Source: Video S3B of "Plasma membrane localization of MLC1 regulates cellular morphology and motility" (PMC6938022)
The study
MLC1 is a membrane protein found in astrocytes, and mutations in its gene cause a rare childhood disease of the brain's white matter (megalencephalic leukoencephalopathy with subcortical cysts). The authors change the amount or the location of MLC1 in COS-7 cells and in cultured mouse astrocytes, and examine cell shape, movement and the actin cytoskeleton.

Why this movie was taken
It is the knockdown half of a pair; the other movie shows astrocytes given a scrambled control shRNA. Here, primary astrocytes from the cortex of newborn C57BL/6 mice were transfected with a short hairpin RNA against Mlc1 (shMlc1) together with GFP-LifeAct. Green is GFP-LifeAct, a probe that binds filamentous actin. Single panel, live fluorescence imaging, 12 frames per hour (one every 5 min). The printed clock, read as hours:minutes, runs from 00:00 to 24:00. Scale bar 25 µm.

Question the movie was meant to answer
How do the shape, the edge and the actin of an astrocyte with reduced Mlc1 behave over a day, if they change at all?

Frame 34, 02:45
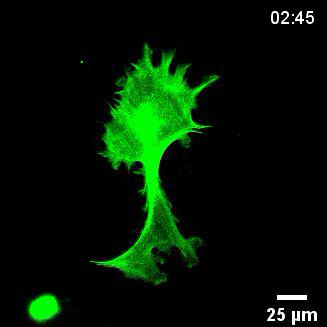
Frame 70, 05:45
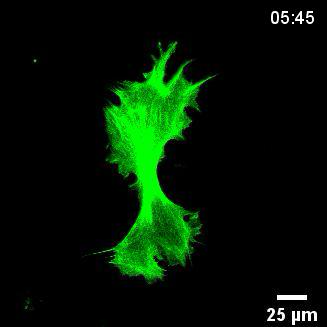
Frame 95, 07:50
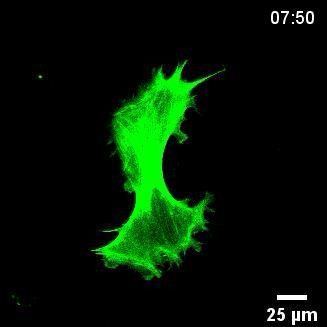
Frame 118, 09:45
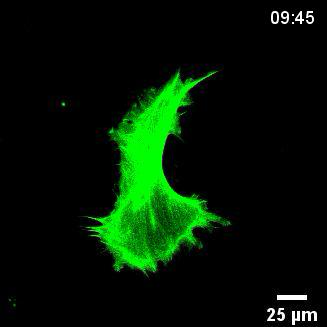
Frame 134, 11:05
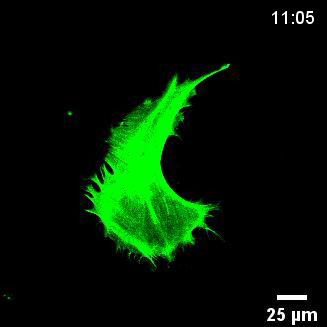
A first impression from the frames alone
A fibre left by the retreating foot arm slides sideways along the cell edge instead of staying pinned. Seen: after the swept arm pulls back, a thin straight fibre sticks out near the foot corner. Across 05:25, 05:45, 06:10, 06:50, 07:30 and 08:10 it sits progressively closer to the neck, roughly 25-30 µm in total. It keeps a similar direction and length. Over the same frames the tail spike tip and the foot's outer margin move much less, so field drift does not explain it. Known: retraction fibres are usually held by residual adhesions and should keep their tips in place. Inference: the fibre may be a filopodium translating laterally along the cortex, its tip adhesion may slide, or an unlabelled cell may hold the tip. It is an independent, much earlier example of the odd sliding noted for the two tall spikes late in the movie, so sliding spikes may be a recurrent behaviour of this cell. The alternative is serial replacement by new fibres.

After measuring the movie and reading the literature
A cell-edge spike slides sideways, tip included
One thin actin spike on a mouse astrocyte glides about 23-26 micrometres sideways along the cell edge in just under three hours, its visible far end moving with it, and spikes on the one scrambled-shRNA control cell also slide.

Two limits come first. Nothing in this movie shows what the fibre's tip touches, so the cause of the sliding cannot be tested. And there is one knockdown cell and one control cell.

When a cell withdraws an arm it often leaves thin actin fibres, usually thought to be pinned to the dish at their tips. The first reader saw one apparently sliding and asked whether it was one fibre or several in turn.

It is one fibre. Kymographs and consecutive frames show an unbroken line, and the tracked shaft moves toward the neck in 36 of 36 steps, never by more than 2 pixels. Between frames 66 and 99 the shaft travels 23 µm at 8.4 µm/h. The visible tip travels 23-26 µm whichever of four brightness cut-offs defines it. If the fibre were straight and pinned further out, it would steepen as its root rises; it flattens instead, and its lines share no outer pivot. The reader was wrong that its length is kept: it shortens from about 24 to 10 µm.

Stage drift does not explain it: the foot's lower margin and tail spike move little, and a bead and debris move in other directions.

Sliding recurs in two later groups of spikes on this cell, with tips not measured there. It is not universal: automatic tracking found 1 of 11 long-lived spikes sliding 10 µm or more, though it missed crowded spikes. The scrambled control slides as well. On one row, 4 of 4 distinct spikes moved left by 11-36 pixels in about two hours, and the longest carries its tip along. Parts of that control cell's edge also move by 12-22 pixels and its neighbour by about 8, so some of this is cell movement. Sliding therefore gives no evidence about Mlc1.

The simplest account is a root riding a reshaping edge and a weakly held tip. Against it, the tip keeps pace with or slightly leads the shaft. Dragging by an unlabelled neighbour remains a serious rival: GFP-negative astrocytes are present in such cultures.

The paper contrasts ruffling with 'somewhat static' control membranes, and its figure covers only the first 80 minutes. Figures 5, 6 and S4 do not show the sliding. The nearest paper, on melanoma cells, describes lateral filopodia and groups retraction fibres with them. Fibroblast bundles drift about 70 times faster. What is left is slow, hours-long transport of whole spikes in two astrocytes: a new case of a known kind. Phase contrast with a tip adhesion marker in untreated astrocytes would decide the cause.

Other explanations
1. Serial replacement: under 3%. 36 of 36 steps run the same way, none above 2 px. 
2. Stage drift: under 3%. Other landmarks stay or move otherwise. 
3. Tip held by an unlabelled moving cell or loose matrix: about 25%. For: partly transfected culture (plated at 50-60% confluence); S4 shows GFP-negative astrocytes beside GFP-positive ones; bead and debris wander; the tip keeps up with or slightly leads the shaft. Against: the tracked bead and debris do not move with the fibre. Needs transmitted light. 
4. Classical lateral drift driven by retrograde actin flow, alone: about 10%. Published 0.16 µm/s against 0.0023 µm/s here, about 70 times slower. 
5. Visible tip is only a brightness cut-off and the true tip is pinned further out: under 5%. Four cut-offs agree and the line turns the wrong way for an outer pivot; a bent, unseen end is not excluded.

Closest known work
Nearest: PMC2910478 (opened, passages). B16F1 melanoma; lateral filopodia move along the lamellipodium or toward the cell body, and one-sided motion goes with turning; microspikes, filopodia and retraction fibres are grouped as interconvertible. Same: bundles move sideways relative to edge and substrate. Left as new: astrocytes, hours rather than minutes, a spike projecting from a concave edge. 
PMC7296148 (opened, passages): fibroblasts on round patches; lateral drift 0.16 µm/s, slowed by blebbistatin; cites Oldenbourg 2000 on growth cones (not opened). About 70 times faster. 
PMC5651867 (abstract only): myosin X clusters move laterally before filopodia start. 
PMC12672979 (opened, passages): Mlc1-null astrocyte mechanics and focal adhesions; no sliding fibres in the passages read.

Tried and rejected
Serial replacement, stage drift and a straight fibre pinned further out were rejected. 
Knockdown-specific effect: rejected, the control slides too. Automatic tracking gave at least 10 µm of sliding in 1 of 11 knockdown and 8 of 34 control tracks; it missed crowded knockdown spikes visible in kymographs and may split one control spike into several tracks, so the groups are not compared. 
Fixed-row control speeds overlap and merge, and slanted spikes drawn in by a retracting edge inflate them; the control neighbour cell also shifted about 8 px left and 4 px up. Some control edges do move: left edge at row 150 from x 142 to 164, right edge at row 200 from 286 to 274, frames 50-100, while right edge rows 100 and 120 stay within 3 px. My first draft's 'most of its other edges move little' was too strong. 
Not run: COS-7 movies; tip adhesion and unlabelled-cell tests (no data).

